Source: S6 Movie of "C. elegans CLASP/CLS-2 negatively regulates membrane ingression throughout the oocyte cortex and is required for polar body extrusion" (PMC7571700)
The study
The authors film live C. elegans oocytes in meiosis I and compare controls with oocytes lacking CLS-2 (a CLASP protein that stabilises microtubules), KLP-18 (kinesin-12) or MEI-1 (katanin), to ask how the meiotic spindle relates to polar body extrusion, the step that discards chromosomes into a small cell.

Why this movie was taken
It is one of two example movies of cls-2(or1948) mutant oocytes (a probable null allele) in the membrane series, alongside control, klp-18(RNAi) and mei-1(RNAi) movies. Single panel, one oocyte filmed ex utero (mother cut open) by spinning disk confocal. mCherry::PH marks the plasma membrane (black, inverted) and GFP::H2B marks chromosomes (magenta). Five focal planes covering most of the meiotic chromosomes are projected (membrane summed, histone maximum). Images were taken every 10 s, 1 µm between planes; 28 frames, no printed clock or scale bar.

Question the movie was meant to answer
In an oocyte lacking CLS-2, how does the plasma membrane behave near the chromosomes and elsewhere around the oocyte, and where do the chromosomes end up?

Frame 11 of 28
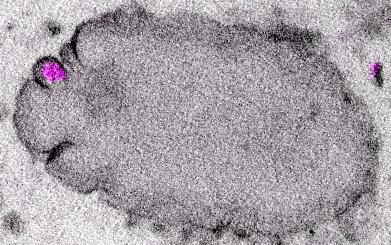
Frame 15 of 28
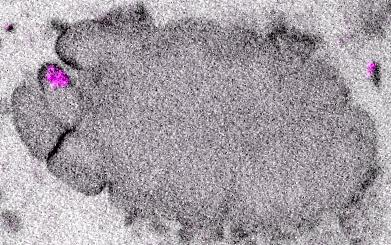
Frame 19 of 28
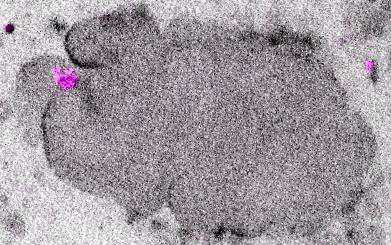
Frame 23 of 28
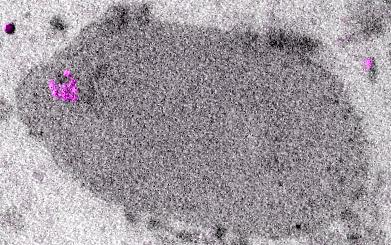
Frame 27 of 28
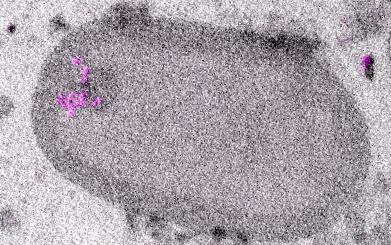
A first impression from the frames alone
The whole chromosome end comes close to being partitioned off as one giant polar-body-like lobe. Seen: in frame 16 the flank furrow meets the U in a three-way membrane junction, outlining three areas: outer lobe, chromosome pocket and main cytoplasm. The wall between pocket and outer lobe fades first (frames 16-18), while the wall facing the main cytoplasm stays strong. By frame 18 a nearly continuous line runs from the flank through the U wall toward the cleft beside the chromosomes, with the chromosomes and large lobe on the same side. By frame 19 this line is gone. Inference: the notes describe enclosure of the chromosomes, but the order of wall loss suggests the pocket merged first with the lobe, so the last barrier would have cut off a much larger cytoplasmic volume than a polar body. The furrow would then be wrong in scale and position rather than simply weak. Drift and projection could overlay separate membranes.

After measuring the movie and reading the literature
Failed polar body furrow briefly outlines large lobe
In one worm egg lacking CLS-2, membrane folds briefly outline a chromosome-containing lobe more than twice the area of the pocket first seen around the chromosomes, without proof that they closed it off, before coming apart within 10 seconds.

What this movie cannot settle comes first. Whether the lobe was truly cut off needs 3D membranes or a cytosol tracer. My own leak test failed on a visibly closed mei-1 lobe, so it is not used.

A polar body normally forms when a small ring closes around chromosomes at the egg surface. In this one CLS-2-deficient oocyte the membrane folds in several places. The first reader saw these folds nearly cut off the whole chromosome end.

The folds are real. In frames 16-18 the flank furrow meets the U-shaped membrane under the chromosomes in a sharp three-way junction. The order of loss also holds. From frame 15 to 18 the inner wall, facing the main cytoplasm, rises in contrast from 35 to 87. The outer wall, facing the lobe, falls from 45 in frame 17 to 21.5 in frame 18, against a null maximum near 19. The outer wall was strong only near the junction, so the pocket may never have been well separated. The outlined area grows from 1,749 px (pocket) to 4,608 px (lobe plus pocket), hand-traced. The closed mei-1 lobe measured 2,537 px.

Two details are weaker than claimed. The frame 18 line probably stays open: cytoplasm-level signal spans roughly 12-15 px, though chromosome signal may add to it and no closed neck was profiled. The line is not entirely gone in frame 19, where a blurred remnant lies beside a new edge. The change is local: the chromosome end decorrelates to 0.75 while the opposite end stays at 0.96.

Depth matters more. In frame 19 the lower lobe is intermediate between outside and cytoplasm, so it probably occupies only some summed planes. The planes were hand-picked for each time point. One oversized ring and separate tilted sheets would look alike.

The other cls-2 movie has a Y-junction but no enclosed lobe. The control and klp-18 movies and the S2 control gallery lack the pattern. mei-1 lobes enlarge, and in S10 visibly enclose the chromosomes before release, which the paper reports.

The paper shows this oocyte as Fig 3C and reports two retracting furrows in 7 of 19 cls-2 oocytes. The 2023 follow-up describes rings that distort, collapse and regress. Neither, in the passages read, describes the junction or lobe size. My reading, inferred, is two widely spaced furrows that approach and regress: an unusually large example of a known failure. A misplaced giant division is not excluded but unlikely; cls-2 myosin rings are mostly fragmented.

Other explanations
1. Projection overlay of membranes at different depths: about 27% as the whole explanation, and very likely a contributor. FOR: in frame 19 the lower lobe is 177.5 against 197 outside and 150 in the upper lobe, so it probably fills only part of the summed depth beside a sharp edge; the inner wall blurs; the five planes are picked by hand for each time point. AGAINST: junction and walls are sharp and continuous in frames 16-18.
2. A true near-complete giant polar body, from one oversized ring almost closing: about 10%. FOR: the outline; chromosomes on the lobe side; closure not strictly excluded. AGAINST: the neck looks open; chromosomes return to the oocyte; in the text, 7 of 11 cls-2 oocytes have fragmented or partial NMY-2 rings, 3 of 11 linear assemblies and 1 of 11 a near-normal ring, none described as oversized (S8 Fig).
3. Plane reselection at frames 18-19 as sole cause of the sudden loss: about 3%. Structures outside the changing end stay correlated.

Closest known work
PMC7571700 (source, opened) is nearest. Same: this oocyte, furrows that retract before pinching; also enlarged mei-1 rings that often enclose chromosomes and regress. Differs: no lobe topology, wall order or size for cls-2. It cites large rings after centralspindlin loss, whole-spindle extrusion after CSNK-1 loss, large unstable polar bodies after anillin loss and very large polar bodies in mei-1; those primary papers were not opened.
PMC10569601 (2023 follow-up, passages opened). Same: in cls-2 a ring often begins to assemble, distorts, usually collapses into a single prominent furrow and regresses. Differs: no oversized partition in the passages read.
Left as new: the junction, the order of wall loss and the lobe area in one oocyte.

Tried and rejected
- Leak test of closure: failed its positive control on the S10 lobe, so discarded.
- Plane switch as sole cause of the frame 18-19 loss: not favoured.
- Whole-image drift: 0.5 px or less.
- Pocket as an extracellular gap: its grey level in frames 12-18 (about 165-172) is near cytoplasm (about 155-165), far from outside (about 212), so rejected.
- Automatic oocyte area: failed, not used.
- Least-cost path for the frame 16 outer wall: wrong route, discarded.

